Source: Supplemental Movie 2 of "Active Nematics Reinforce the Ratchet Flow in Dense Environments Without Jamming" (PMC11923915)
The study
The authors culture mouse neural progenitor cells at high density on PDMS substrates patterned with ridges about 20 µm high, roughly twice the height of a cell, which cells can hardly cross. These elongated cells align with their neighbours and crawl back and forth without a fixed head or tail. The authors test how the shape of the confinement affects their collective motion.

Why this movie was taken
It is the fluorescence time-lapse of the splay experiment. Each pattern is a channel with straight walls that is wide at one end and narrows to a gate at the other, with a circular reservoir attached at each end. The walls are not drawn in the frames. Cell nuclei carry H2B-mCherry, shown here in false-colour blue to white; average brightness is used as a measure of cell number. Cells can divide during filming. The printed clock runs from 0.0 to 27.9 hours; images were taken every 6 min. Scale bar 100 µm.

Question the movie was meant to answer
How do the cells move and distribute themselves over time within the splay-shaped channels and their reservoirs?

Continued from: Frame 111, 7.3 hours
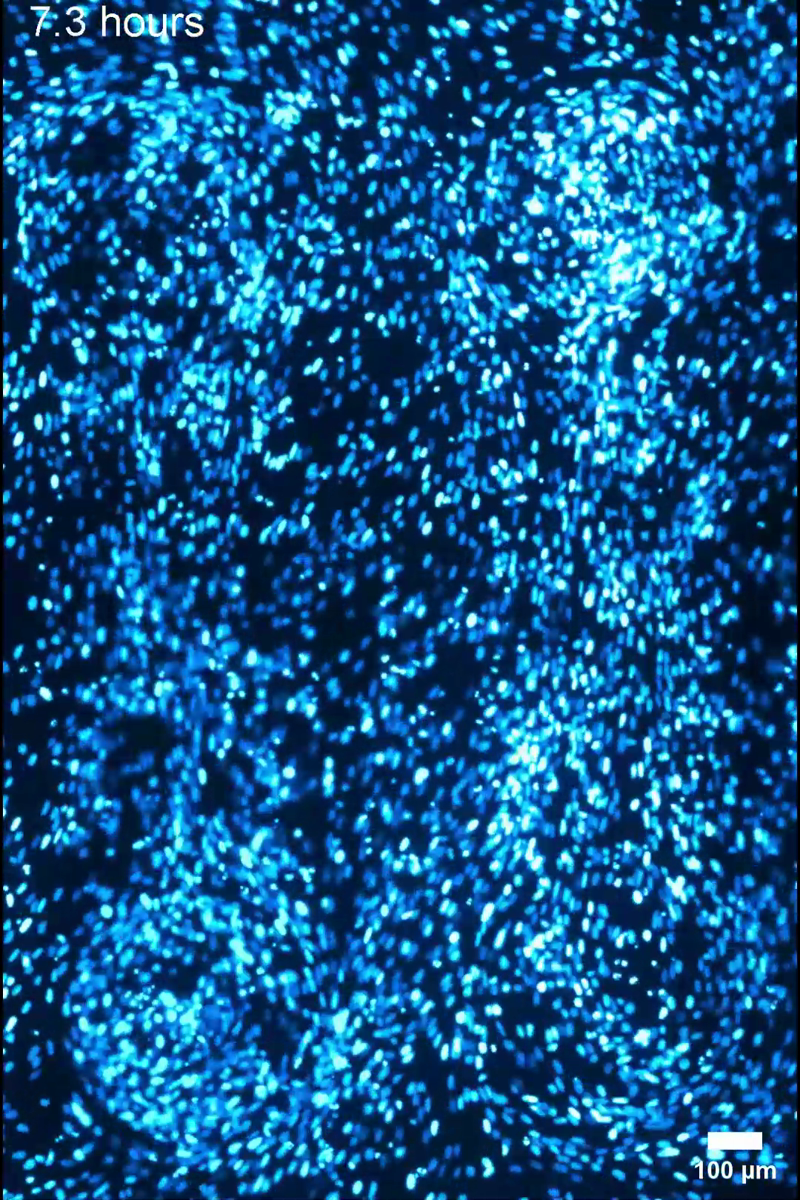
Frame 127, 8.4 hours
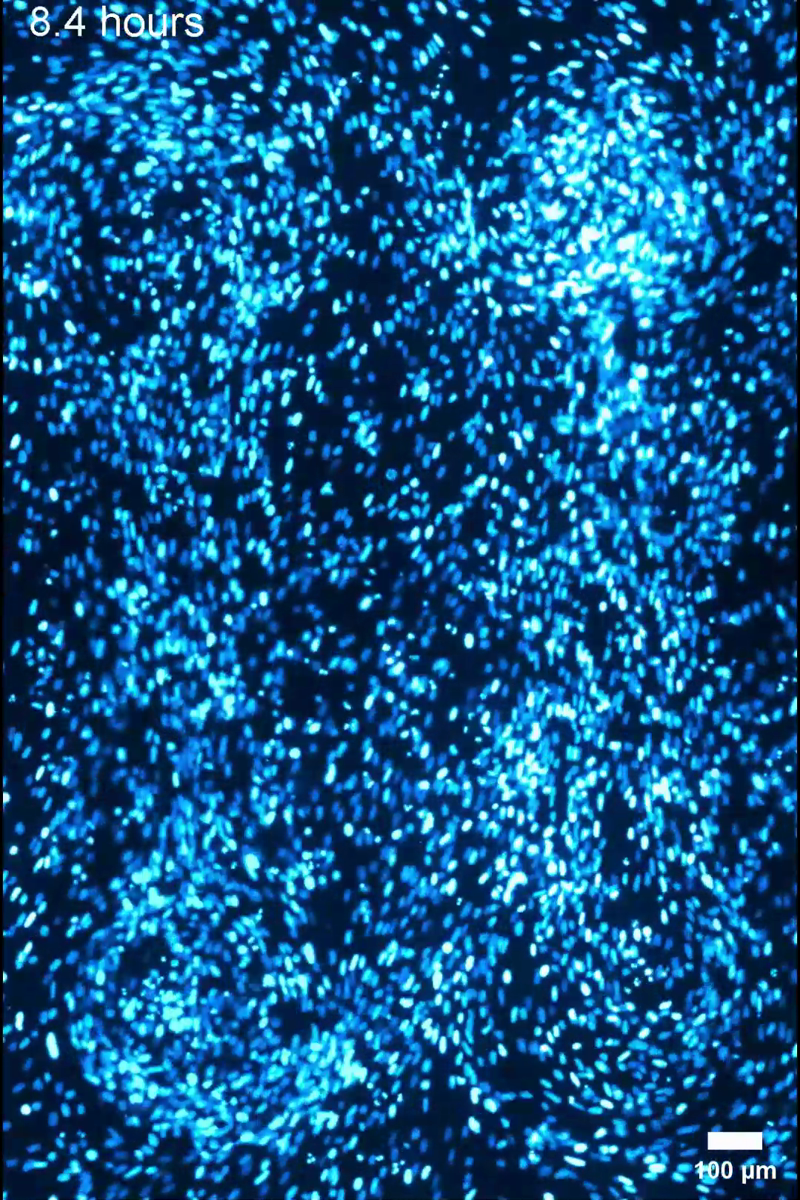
The progenitors shift the density contrast in opposite senses in the two patterns. In the first, the crowded narrow-end reservoir brightens while its wide-end partner keeps dimming, so their ratio climbs from about 1.65 to 1.8 within this hour. Nuclei in the channel move toward the gate at about 10 µm/h, which fits cells leaving the wide end, although too few can be followed through the gate itself to show how many enter. The file below the gate thins by about 7.8 hours, then regathers into a compact line by 8.4 hours, with the reservoir again densest on its gate side.

In the neighbouring pattern, cells continue to leave the lower reservoir through the neck, about 34 µm/h on average near the gate. That reservoir stops gaining brightness while its wide-end partner fills, so the ratio there falls to about 1.15. The remaining cells reorganise into a crowded rim around a small central clump, with sparser ground between, probably because the ridge holds outer cells parallel to it. Bare ground beside the neck, outside the ridges, partly fills. The gates therefore pass cells both ways rather than trapping them.

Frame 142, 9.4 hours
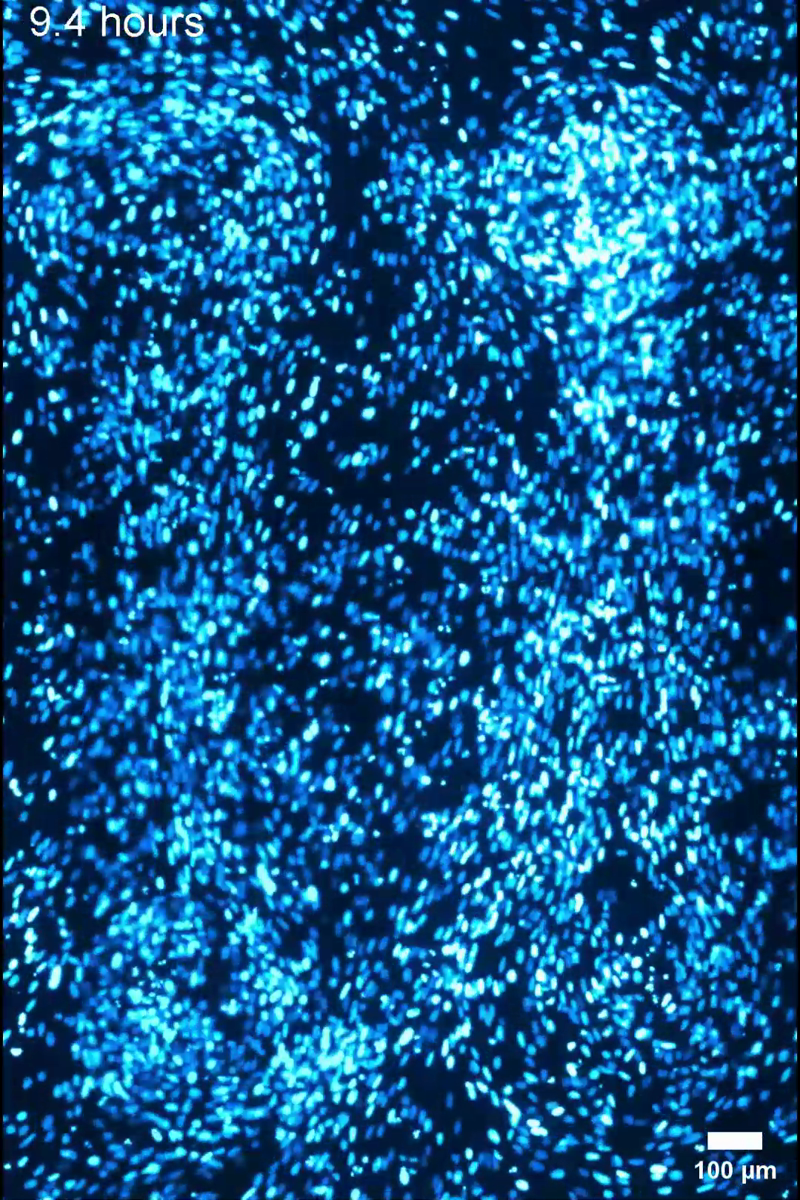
The progenitors widen the contrast in the first pattern: past the gate the reservoir brightens further, the wide-end reservoir is now about a tenth dimmer than at 5.4 hours, and their ratio reaches about 1.9. The losing reservoir borders a channel whose nuclei have drifted mostly toward the gate, so departure from the wide end is likely, though arrival past the gate is inferred. At that gate, the compact file loosens by about 8.7 hours. From about 9.0 hours the neck fills again, and nuclei also gather outside the ridge beside it, which makes the tongue look wider than the passage is.

The neighbouring pattern's wide-end reservoir keeps filling. Its nuclei sweep in a broad curved band along the top and the side facing the other pattern, with bare ground just outside, as expected if a ridge keeps elongated cells parallel to it; its centre is still thinner. Cells continue to leave its lower reservoir through the gate and climb the channel as a group, while others approach from the wide end. Inside that lower reservoir, the crowded rim and central clump merge into a less ordered population, though blur contributes, so the ring was a transient arrangement.

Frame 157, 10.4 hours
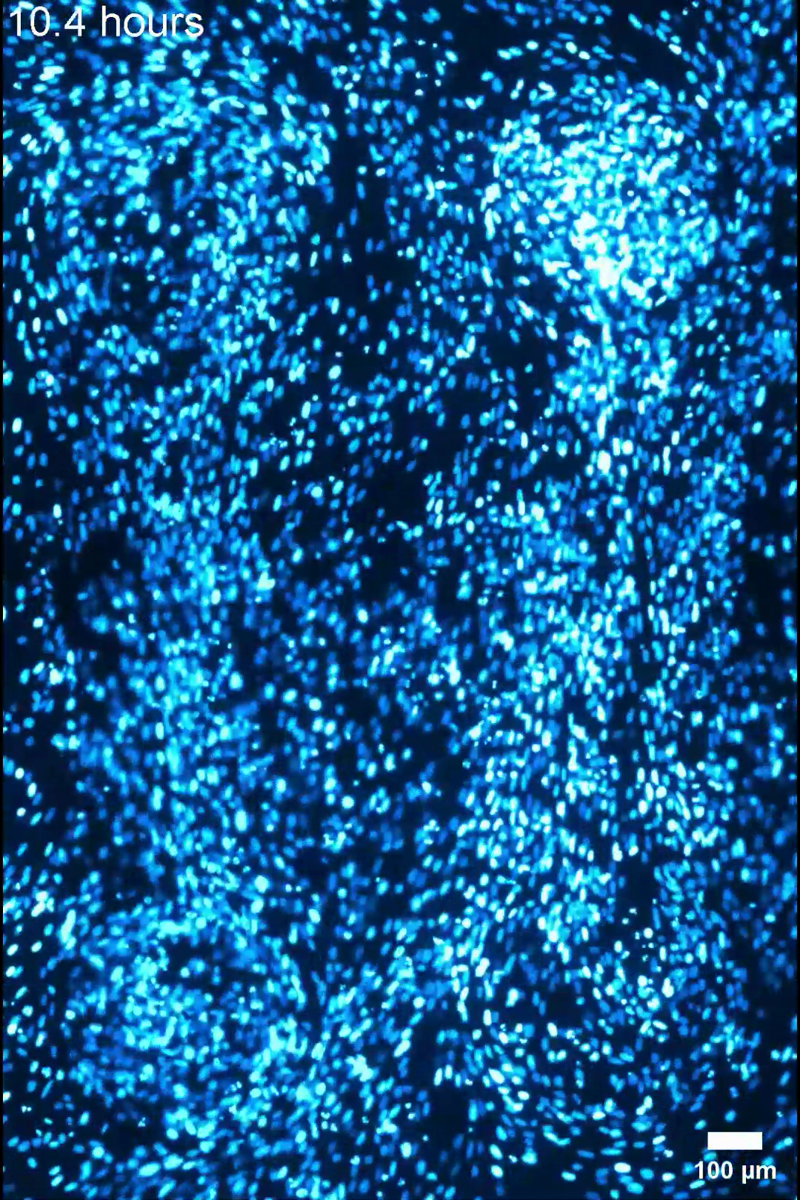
The progenitors leaving the neighbouring pattern's lower reservoir form a clear outward stream: near the gate nuclei move away from the reservoir at about 41 µm/h on average, and the group that emerged from the neck reaches well up the channel. Cells from the wide end keep coming the other way at about 27 µm/h, so the two streams converge and the middle of this channel has thickened markedly since 8.4 hours. This reservoir's brightness contrast with its wide-end partner is now almost gone, about 1.1, so retention past the gate is not permanent. It keeps a round outline while the dense clump inside spreads out. At the wide end, the curved band loosens as a lengthwise stream links its inner flank to the channel.

In the first pattern, the neck holds a thin file of lengthwise nuclei by 10.4 hours, and the disc past the gate regains a sharper gate-side edge. Nuclei in the wide half of the channel continue toward the gate at about 17 µm/h and fill its gaps. Near the mouth of the wide-end reservoir the bare patch shrinks, closed by neighbours moving in within about an hour, faster than division would likely allow.

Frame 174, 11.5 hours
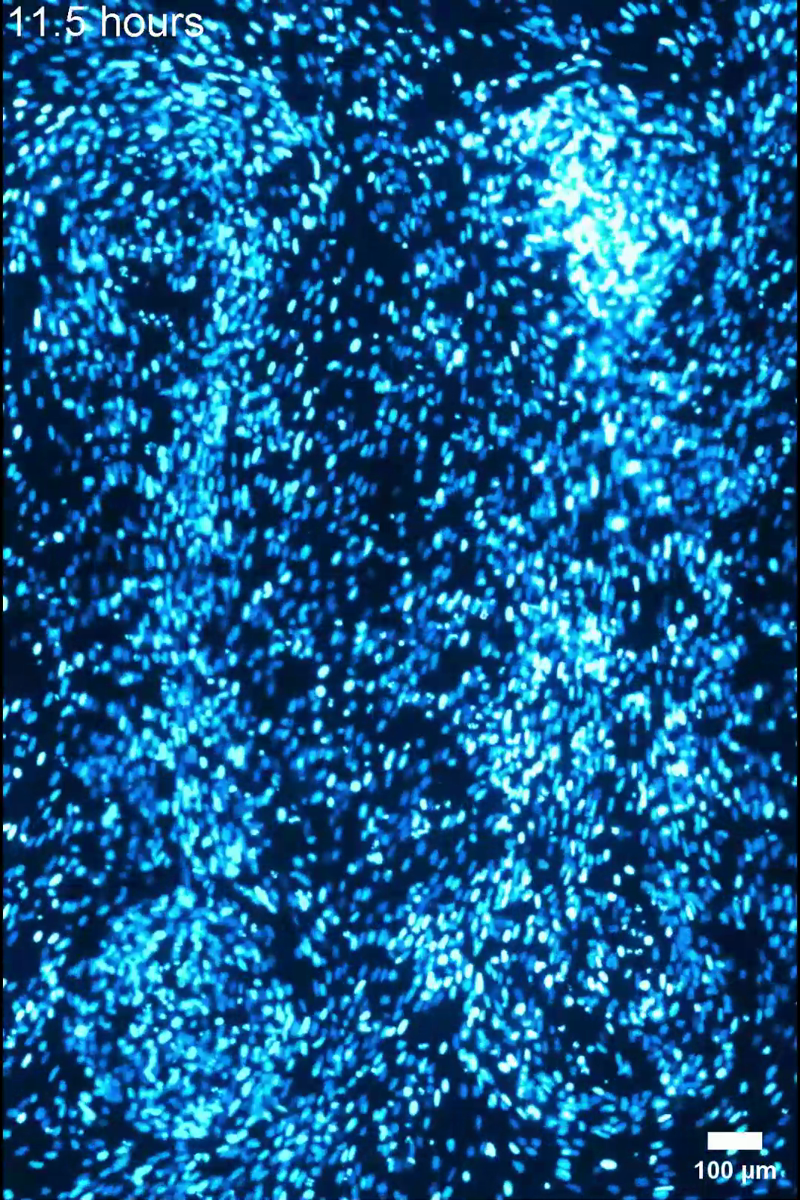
The progenitors in the first pattern pull together on the gate side of the narrow-end reservoir. From about 10.8 hours the crowded disc thins along its flanks while its densest cells form an oblique wedge reaching the gate, hazy enough by 11.5 hours to suggest overlapping nuclei. The neck file meanwhile breaks up, and some of the blurred nuclei that appear near it lie outside the ridge. Cells may have entered from the file, but nuclei near this gate show almost no average drift, so inward gathering of reservoir cells could produce the wedge alone, and defocus exaggerates its brightness.

In the neighbouring channel the stream leaving the lower reservoir stops, and the first files turn back toward it from about 11 hours. The reservoir fills its hollow centre by about 10.9 hours and stays evenly packed. Just above it, channel cells bunch up while the gate thins to a slender thread, as expected if a tight passage limits exchange. At that pattern's wide end, nuclei curve along the rim and continue into a narrower lengthwise column, where they run toward the gate at about 24 µm/h. This channel is thus fed from its wide end even while its gate has passed cells outward.

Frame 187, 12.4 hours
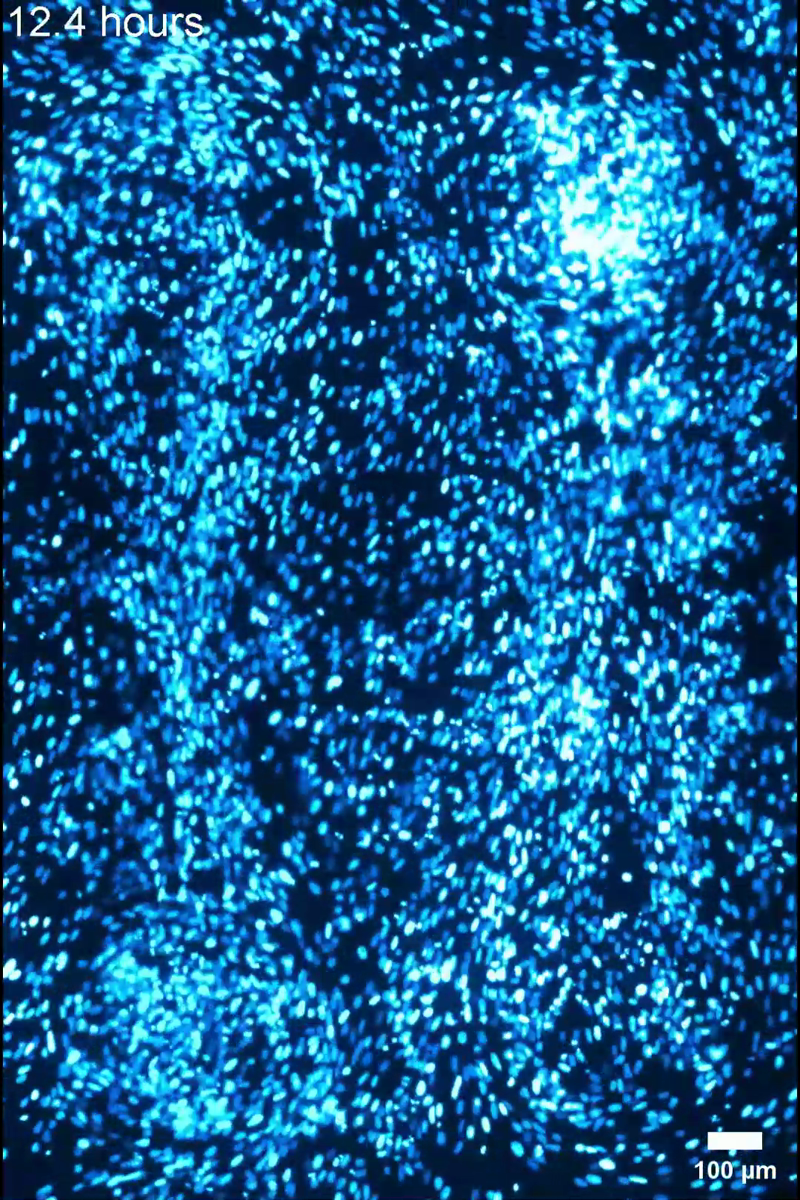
The progenitors in the neighbouring pattern now enter the lower reservoir through the gate. Nuclei close to the gate move inward at about 17 µm/h, reversing the outflow that ended around 10.4 hours, and the reservoir brightens slightly faster than its wide-end partner. From about 12.0 hours its cells draw into a dense patch on the outer side, which spreads deeper by 12.4 hours while the gate-side part thins, so the even packing I noted at 11.5 hours did not last. The patch lies away from the gate, so regrouping inside the reservoir must contribute as well as arrivals. The bunch above the gate loosens into lengthwise nuclei bounded by the straight channel wall.

In the first pattern, the oblique wedge shortens into a compact core on the reservoir's gate side, with dimmer, hazy nuclei in and beside the neck. This fits crowding behind the gate, though overlap and defocus prevent counting. At the wide end, a bright cluster beside the reservoir disperses and the interior fills more evenly.

The neighbouring pattern's upper rim band breaks up again, so wall-following there is intermittent.

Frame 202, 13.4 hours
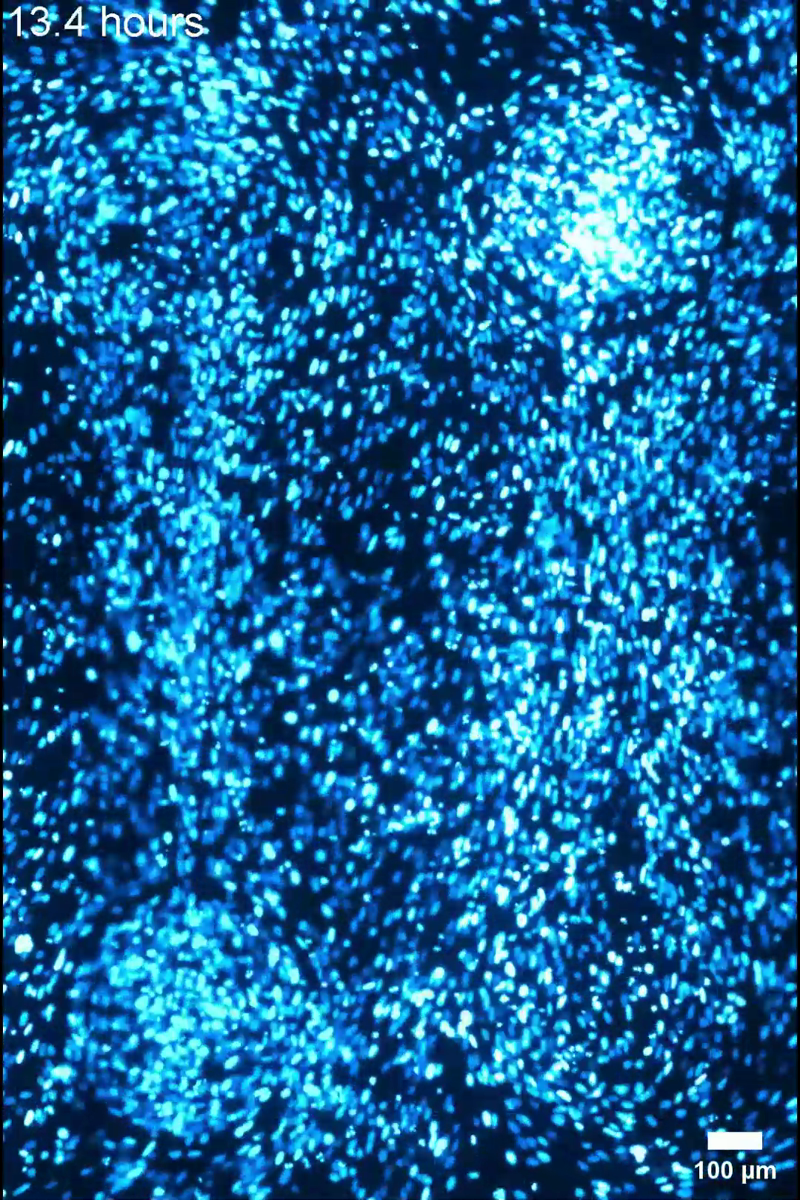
The progenitors keep entering the neighbouring pattern's lower reservoir. Nuclei near the gate move inward at about 30 µm/h, the stretch just above it empties by about a quarter, and the reservoir brightens by about 6 percent, twice the rise in its wide-end partner. Arrivals through the thin file in the neck are therefore the likely source, with division too slow to do this alone in an hour. The patch I noted on the outer side did not last: by about 13.0 hours the cells form a rounder disc, densest near the middle, with nuclei following parts of the rim. In the channel above, a bunch of nuclei gathers around 12.9 hours and then spreads along the column, probably as crowded cells ease apart along their shared axis.

In the first pattern, the reservoir past the gate spreads into a fuller disc while keeping its gate-side core, and its nuclei are easier to resolve, so the earlier haze was partly defocus. Below the gate, separate clusters merge into a broad, even band of lengthwise nuclei, which fills the channel and also both flanks outside its walls, so alignment here does not depend on confinement alone. Both narrow-end reservoirs stay crowded.

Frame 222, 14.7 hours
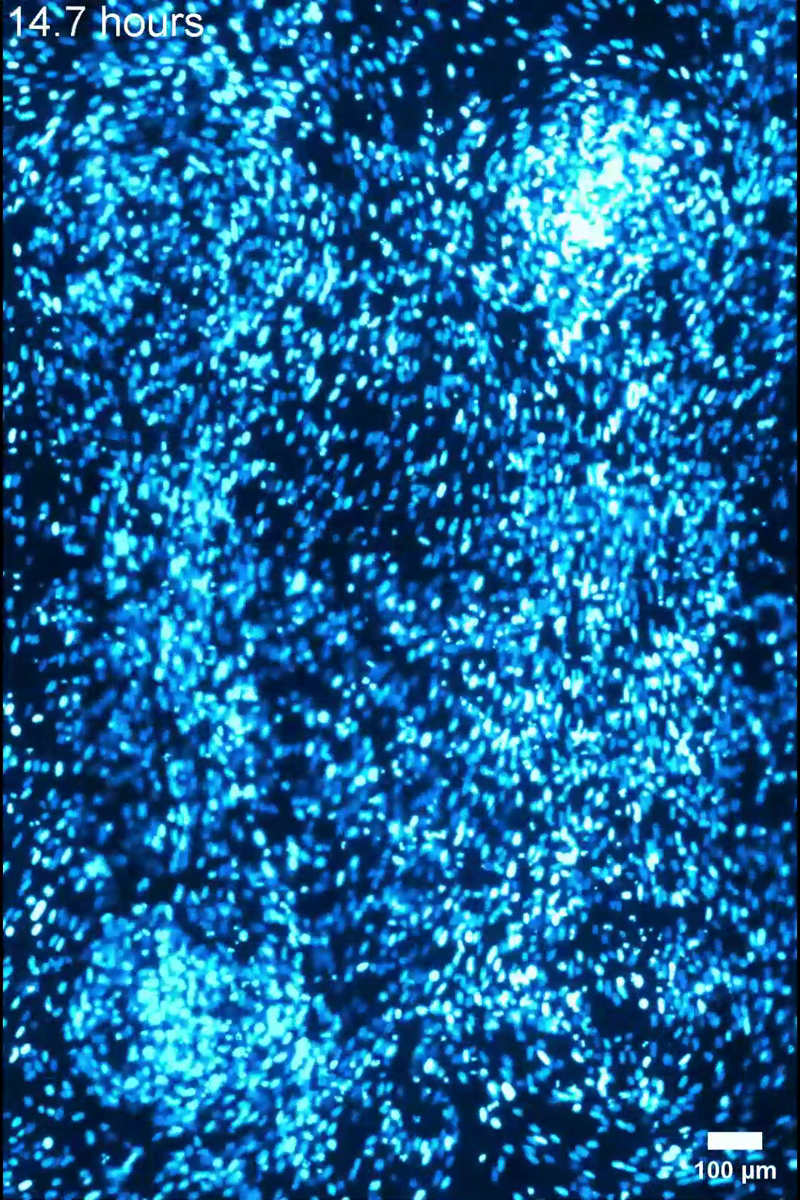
The progenitors continue to pass inward through the neighbouring pattern's gate, at about 35 µm/h on average near it, and the lower reservoir keeps brightening. Its contrast with the wide end has recovered to about 1.2 from 1.1 at 10.4 hours. Entry thus follows the earlier outflow, so this gate's direction alternates over several hours. Upstream, lengthwise nuclei bunch some way above the gate from about 14.0 hours, while only a slender, intermittent thread continues to the reservoir, probably because converging walls slow cells before the passage. Past the gate, the central disc I described at 13.4 hours spreads toward the side facing the other pattern, so that centring was temporary.

At the first pattern's gate, a few bright nuclei collect in the neck and just outside its wall from about 13.6 hours, and by 14.7 hours the crowded reservoir narrows from a dense core toward the gate. Nuclei in this neck show almost no average drift, so the taper need not mean net passage.

The wide-end reservoirs remain looser, with nuclei curving along parts of their rims.

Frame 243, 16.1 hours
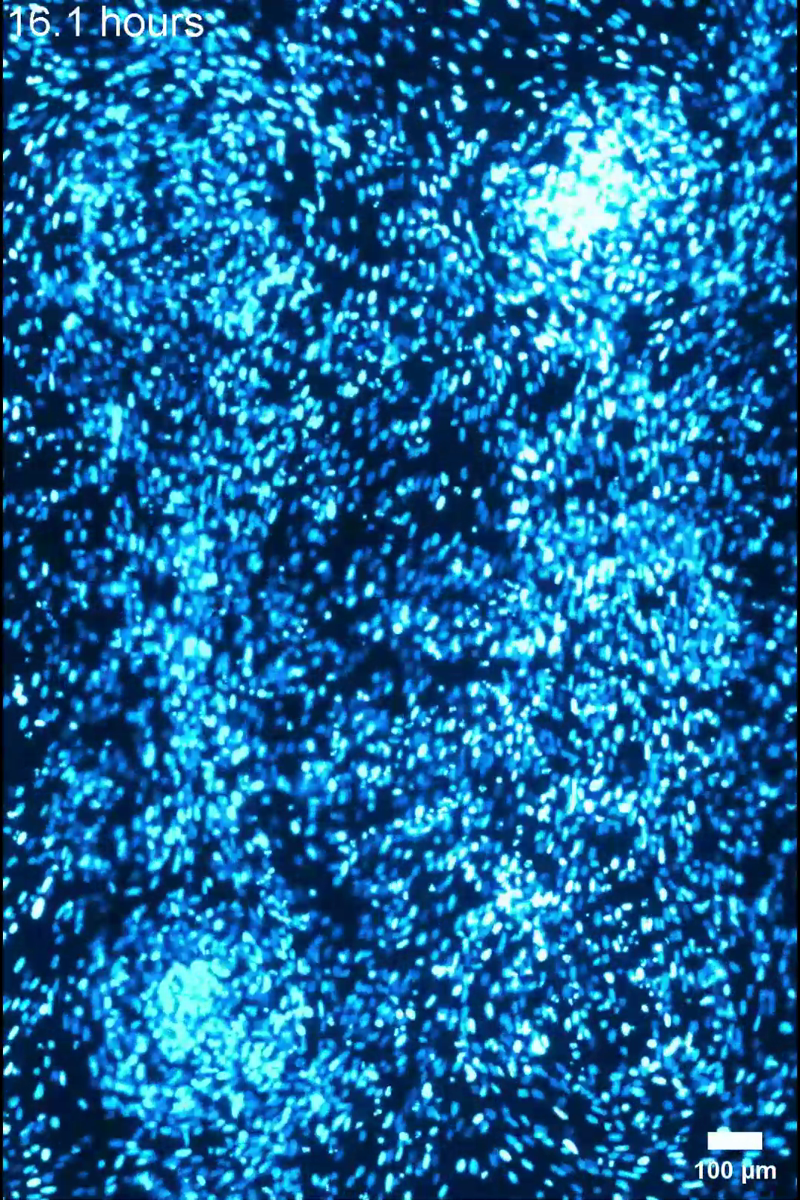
The progenitors even out in the first pattern's wide-end reservoir while those past its gate pack more tightly. At the wide end, neighbours move step by step into a bare patch that held small bright fragments, probably of dying cells. By 15.8 hours scattered nuclei occupy most of it, and many outer nuclei curve along the rim. Crawling into free space explains this better than division within about an hour. A new bright cluster gathers from about 15.4 hours just outside that reservoir, against the outer face of its ridge, so local clumping continues on open ground too.

At the narrow end, the funnel I described at 14.7 hours retracts into a compact, hazy core, which widens from about 130 to 190 µm and is ringed by separate nuclei, with a looser file still in the neck. Overlapping cells would produce this, but the core is too bright to count.

In the neighbouring pattern's lower reservoir, the sideways extension draws back into a rounder disc, densest near its centre, below a slender lengthwise column. The inflow through this gate has ended, yet the core persists, so inward regrouping now shapes it. Both dense cores sit past the gates, as retention there would predict.

